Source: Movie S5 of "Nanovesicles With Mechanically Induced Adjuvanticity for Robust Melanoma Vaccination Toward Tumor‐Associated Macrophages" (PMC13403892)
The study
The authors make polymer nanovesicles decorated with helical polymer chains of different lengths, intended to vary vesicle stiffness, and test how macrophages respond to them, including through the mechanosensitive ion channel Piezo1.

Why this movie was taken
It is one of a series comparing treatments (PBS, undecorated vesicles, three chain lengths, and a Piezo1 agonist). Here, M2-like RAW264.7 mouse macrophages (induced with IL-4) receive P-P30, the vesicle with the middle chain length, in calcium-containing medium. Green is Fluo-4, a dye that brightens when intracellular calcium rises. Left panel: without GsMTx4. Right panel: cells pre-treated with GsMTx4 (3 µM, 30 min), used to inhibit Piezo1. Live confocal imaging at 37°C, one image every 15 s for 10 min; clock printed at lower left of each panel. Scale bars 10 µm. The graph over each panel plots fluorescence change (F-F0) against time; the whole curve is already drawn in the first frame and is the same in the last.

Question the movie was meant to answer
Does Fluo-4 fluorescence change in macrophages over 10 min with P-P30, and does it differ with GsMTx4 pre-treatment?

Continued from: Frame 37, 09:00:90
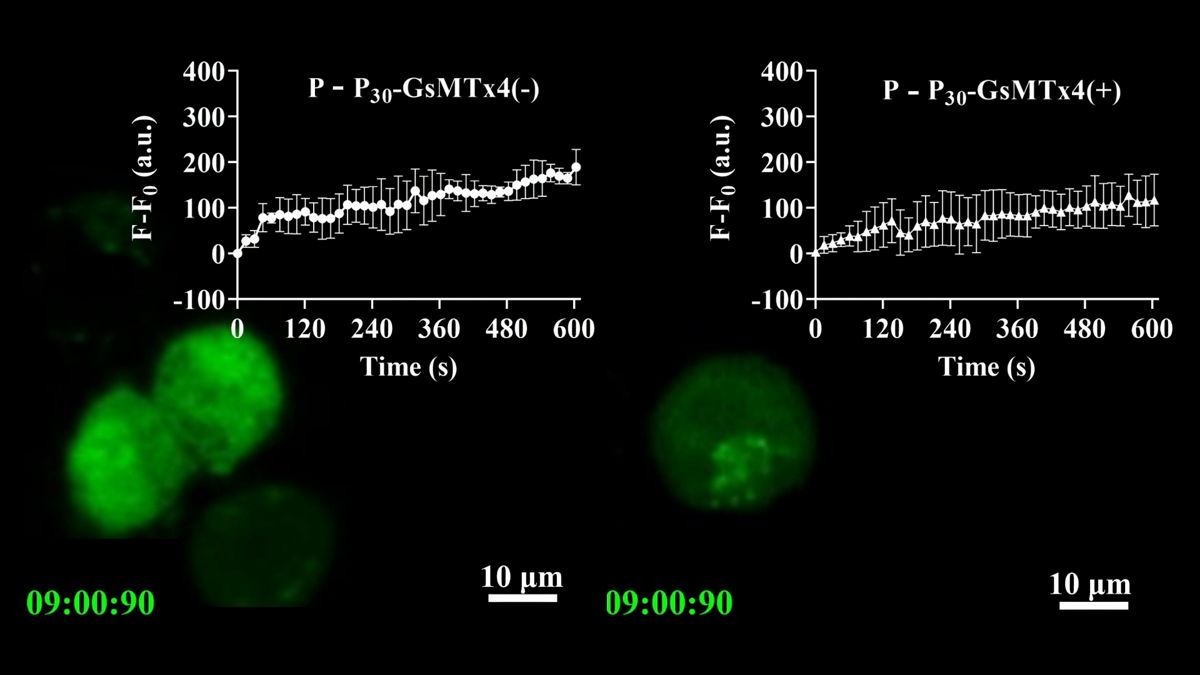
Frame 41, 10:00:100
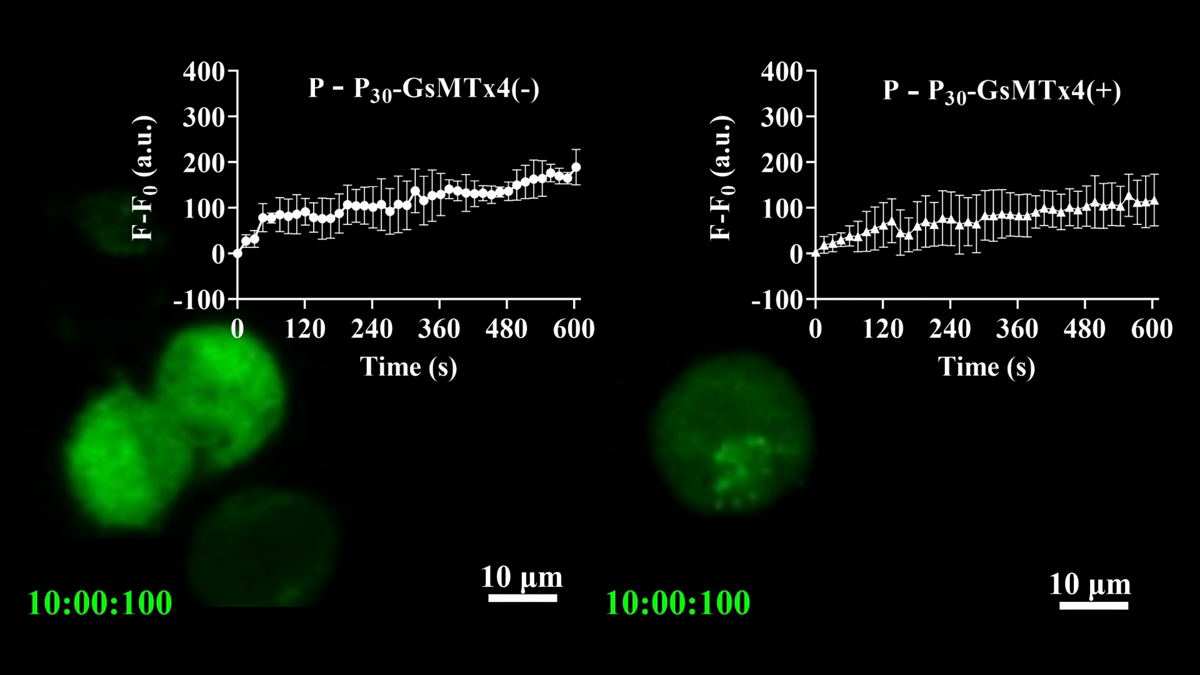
The untreated pair probably ends with calcium still raised: Fluo-4 finishes about 25% above its start, without spikes, waves or a clear further rise. The bright half of the lower cell keeps its sharp border, further favouring a nucleus or uneven thickness over local entry. The upper partner's nub is still visible at 9:15 and smooths away by 9:30. The lower cell raises a faint, ragged tuft near the junction by 9:45, probably an actin ruffle, so membrane remodelling continues.

The GsMTx4-treated cell stays round with its punctate cluster, and its diffuse signal climbs further, to about 30% above its start. As a fraction of starting signal it therefore rises about as much as the untreated pair. Group means finish near 190 untreated and 115 treated, with slightly overlapping error bars. In the companion PBS movie the means end near 15 and -60, about the same gap. The lower treated curve may therefore come largely from a downward drift with GsMTx4, such as less resting entry or dye loss, rather than from blocking the response to P-P30. Piezo1 knockdown, calcium-free medium and F/F0 in many cells would help separate these.

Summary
Macrophages keep cytosolic calcium low by pumping it out of the cell and into the endoplasmic reticulum, so opening membrane channels or releasing stores raises it. In the untreated pair, Fluo-4 changed little for 30 s, stepped up by about 13% at 0:45, and brightened further in one cell to 1:45. It dipped near 2:15, stepped up again between 4:30 and 5:15, then stayed roughly level to 10:00, about 25% above its start and without visible spikes or waves. This probably reflects raised calcium with influx or release roughly balanced by pumping. A dim neighbour came into view by 0:15, before the first step, and then stayed level, so a general brightness change is unlikely, though small focus changes may contribute. The pair kept remodelling its edges: a long process retracted by 0:45, and stubs, lobes and ruffles came and went until 9:45.

The GsMTx4-treated cell also brightened: its diffuse signal rose about 20% by 2:00, fell back by 4:30 as puncta spread into strands, then climbed to about 30% above its start by 10:00. It lost its lower projections by about 6:15 and rounded up. Both plotted group means rose, in an early step then gradually without inhibitor, and more slowly with it.

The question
Yes, Fluo-4 rises over 10 min with P-P30; how far GsMTx4 alters that response remains open. The untreated pair is clearly brighter at 0:45, 5:15 and 10:00 than at 0:00. The GsMTx4-treated cell starts at about 40% of the pair's brightness and rises by a similar fraction, though less in absolute terms, at 2:00 and again by 10:00. The group means end near 190 and 115, but F-F0 doesn't correct for starting signal. In the companion PBS movie the means end near 15 without GsMTx4 and -60 with it, so P-P30 lifts both conditions by about 175, and the gap of about 75 is present without vesicles. The comparison supports a P-P30 effect, but not a clear block of it by GsMTx4, and it cannot identify Piezo1. With the Piezo1 agonist Yoda1 the gap is far larger (about 680 against 215), so the inhibitor can reduce a strong Piezo1 response. Few cells are shown and the display scaling is unknown.

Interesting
First, faint puncta beside the probable nucleus of the GsMTx4-treated cell brighten from 2:30, form strands by 4:30 and tighten by 7:45. They spread while the diffuse signal falls, which could be mitochondria taking up calcium, dye in endolysosomes, or a focus shift; I am sure of the cluster but not its identity. Puncta or similar clusters also appear in PBS cells, so neither P-P30 nor GsMTx4 is required. LysoTracker, a mitochondrial marker, labelled P-P30 and measurements excluding puncta would test this.

Second, GsMTx4 seems to add a roughly constant downward offset, about 75 to 100 at 10 min for PBS and every vesicle. Less resting calcium entry is possible, as is faster dye loss or bleaching. GsMTx4 without imaging between the first and last points, or a ratiometric dye, would separate these.

Third, the neighbour stays dim and level beside the bright pair from 0:15 to 10:00. It may be poorly loaded or respond less; I lean towards poor loading. Fura-2 with ionomycin at the end would distinguish these, and Piezo1 staining could then relate any real difference to channel abundance.

